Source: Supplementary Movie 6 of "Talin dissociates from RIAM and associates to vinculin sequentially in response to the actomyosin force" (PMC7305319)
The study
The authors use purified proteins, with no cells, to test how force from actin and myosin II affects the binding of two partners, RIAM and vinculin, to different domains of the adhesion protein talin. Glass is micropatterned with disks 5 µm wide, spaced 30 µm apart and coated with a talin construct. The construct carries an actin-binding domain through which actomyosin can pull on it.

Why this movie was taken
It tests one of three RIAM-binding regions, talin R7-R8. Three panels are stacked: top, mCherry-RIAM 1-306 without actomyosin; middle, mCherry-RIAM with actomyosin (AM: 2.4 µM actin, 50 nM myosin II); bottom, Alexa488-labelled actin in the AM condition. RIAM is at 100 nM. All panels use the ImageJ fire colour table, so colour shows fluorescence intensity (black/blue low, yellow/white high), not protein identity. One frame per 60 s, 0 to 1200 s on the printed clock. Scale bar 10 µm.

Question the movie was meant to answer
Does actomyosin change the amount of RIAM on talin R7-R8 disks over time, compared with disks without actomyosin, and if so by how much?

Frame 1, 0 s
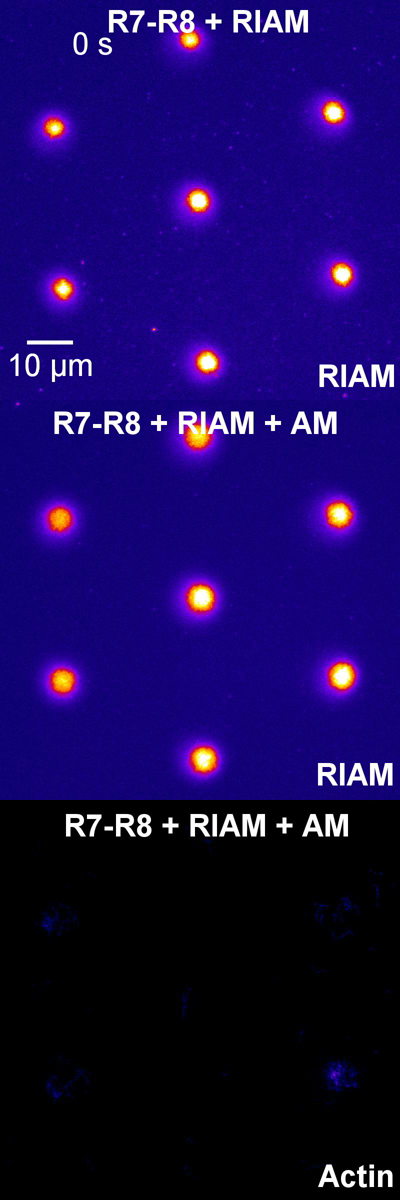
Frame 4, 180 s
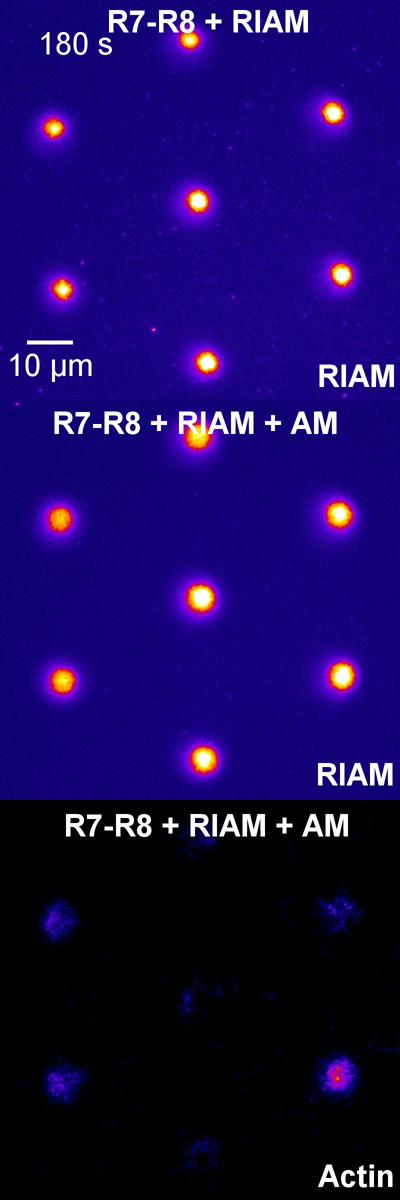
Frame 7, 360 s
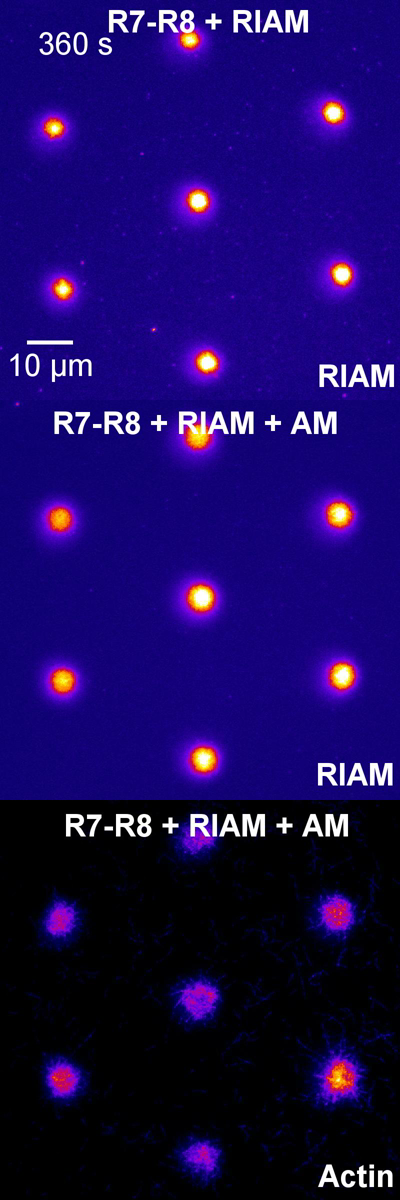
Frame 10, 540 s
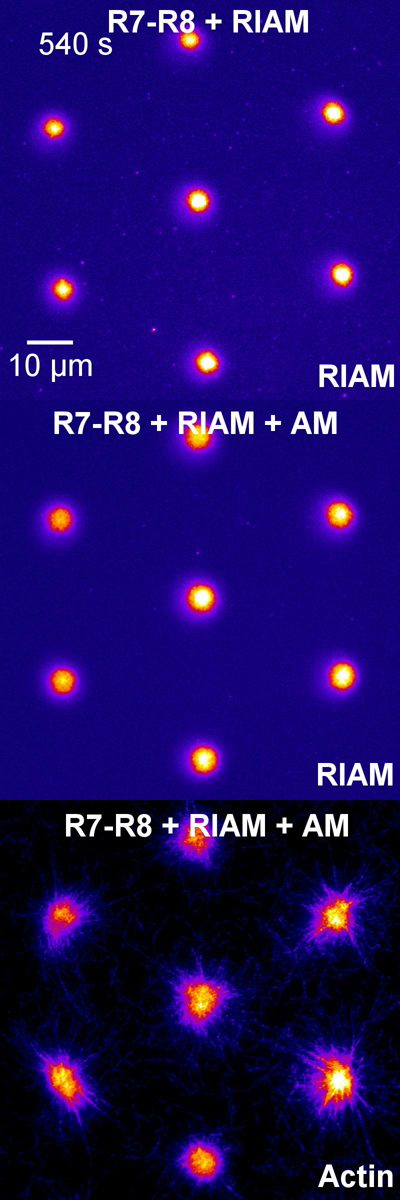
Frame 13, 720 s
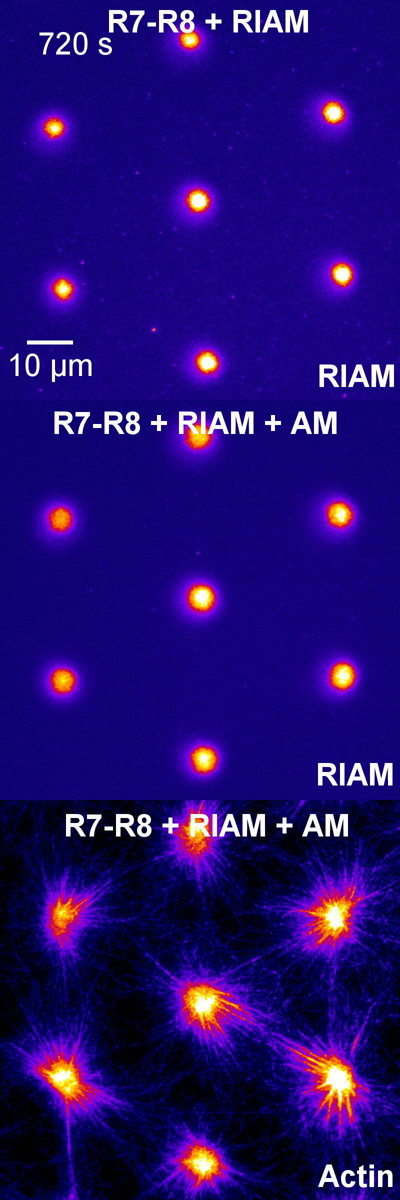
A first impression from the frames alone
RIAM loss starts together although disks acquire actin minutes apart. Frames: the lower-right disk has a dense actin meshwork by frame 4, whereas the central and bottom disks have little until frames 5-6. My earlier measurements put RIAM flat to frame 6, then 3-5% down on all six measurable disks at frame 7. If local actin pull or competition set the loss, the early disk should lead. Inference: either force on all disks begins only when myosin becomes effective across the field, or part of the loss is a field-wide optical or chemical effect. This bears directly on how much of the extra 13% is mechanical.

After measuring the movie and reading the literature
One early-actin disk loses RIAM slightly earlier
Of six talin R7-R8 disks, the one that gathers actin first also starts losing RIAM first, and a one-frame drop of about 3% on all six, of untested cause, makes the other five look simultaneous.

The question is whether RIAM leaves talin R7-R8 when actomyosin reaches each disk, or on a timetable shared by the whole field. Two tests cannot be run here: there is no illumination reference and no labelled myosin. The cause of any shared change is therefore untested.

The first reader was right on two points. Actin arrival is staggered, from 122 s on the lower-right disk to 326-335 s on the central and bottom disks. And from frame 6 to 7 RIAM falls on 6 of 6 disks, by 2.5-3.7%, without following local actin.

The claim that the early disk does not lead is wrong for this one disk. The lower-right disk is at 0.98 at frames 5-6 while the other five are at 0.995-1.017. It is the lowest of six in 9 of 9 start-normalised measurements, though not with end normalisation in the edge and halo. This is 1 of 6 disks: without it, the early ordering disappears (r=0.27 and 0.44 at the first two levels). Later core levels keep some order (r=0.65-0.94), but the edge ring does not.

Other constructs split. On R1-R2-R3, disks with earlier actin lose RIAM earlier in 2 of 2 movies (r=0.97, 0.96). On R11 the order is not significant in 2 of 2 movies (r=0.57, 0.54), a shared curve predicts left-out disks better than the local model, and in Movie 5 the slope has the wrong sign.

I therefore favour local release plus a common step, at about 60%. In Movie 6 this combination predicts best (0.0081, against 0.0108 field-wide and 0.0128 local alone), with a common drop of about 2.4% at frame 7, but it is also the more flexible model. Dividing out the step spreads the apparently simultaneous onsets of the five other disks to 439-528 s. Common jumps of 1.6-2.3% at frames 1-2, with and without actomyosin, make an optical step plausible. That remains inference; a shared chemical or myosin effect is not excluded, nor is simple lack of resolution.

The paper states that RIAM loss on R1-R2-R3 begins as actomyosin accumulates, and reports the mild R7-R8 loss as a 60-disk mean. It aligns each disk on its own maximum, so this ordering is not shown. What is left as new is small.

One lead: on 6 of 6 R7-R8 disks RIAM loss lags actin by 125-204 s, against medians of 9-57 s elsewhere. It comes from one field and needs raw traces and replicates.

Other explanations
1. Field-wide myosin onset near 330 s (about 15%). For: step on 6 of 6 disks, sustained, independent of local actin; R11 movies are predicted at least as well by a shared curve. Against: LR declines earlier; R1-R2-R3 is locally ordered. Myosin is not imaged.
2. Field-wide optical or chemical loss alone (about 7%). For: common jumps of 1.6-2.3% elsewhere; control disks lose about 2-5%. Against: AM disks end at 0.82-0.85.
3. LR lead is chance disk divergence, so early timing is simply unresolved (about 18%). For: without LR the early order vanishes (r=0.27); core slope p about 0.09; lead not reproduced by end normalisation in edge and halo; control disks diverge up to 2%. Against: LR is the disk predicted in advance, and lowest in 9 of 9 start-normalised measurements.
4. Local actin masking or competition rather than force: within the local reading, not separable here. Myosin dependence is shown for R1-R2-R3 only (Supplementary Fig. 3).

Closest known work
Nearest: PMC7305319 (source, passages opened). Same assay; says RIAM loss begins as actomyosin accumulates, and plots means. Left as new: only the disk-by-disk ordering within a field, and the frame-7 step, in display data. PMC6054372 (passages opened): R7-R8 unfolding by force and loss of another R8 partner, DLC1, by AFM and in cells; it gives R7-R8 intermediate stability; no RIAM hits in the search of its text, no disks. PMC11532549 (passages opened): same laboratory, micropatterned vinculin-binding assay; no RIAM-loss kinetics in the passages. PMC12412656 and PMC12871151: search openings only, RIAM-talin in cells.

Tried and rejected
Focus or drift as cause of the step: not seen. Repeated or spliced frames: none. Far background as illumination monitor: uninformative, moves about 0.1 unit and the display floor is unknown. Step scaling with local actin: no. Purely local kinetics in Movie 6: worse than a field-wide curve. Order without LR: lost at early levels, and absent in the edge ring. Movie 7 disk with no usable onset excluded. Movie 3 not measured because it carries no RIAM. The first version of this report left out the R11 model comparisons that went against the local reading; they are now included and its likelihood is lowered.

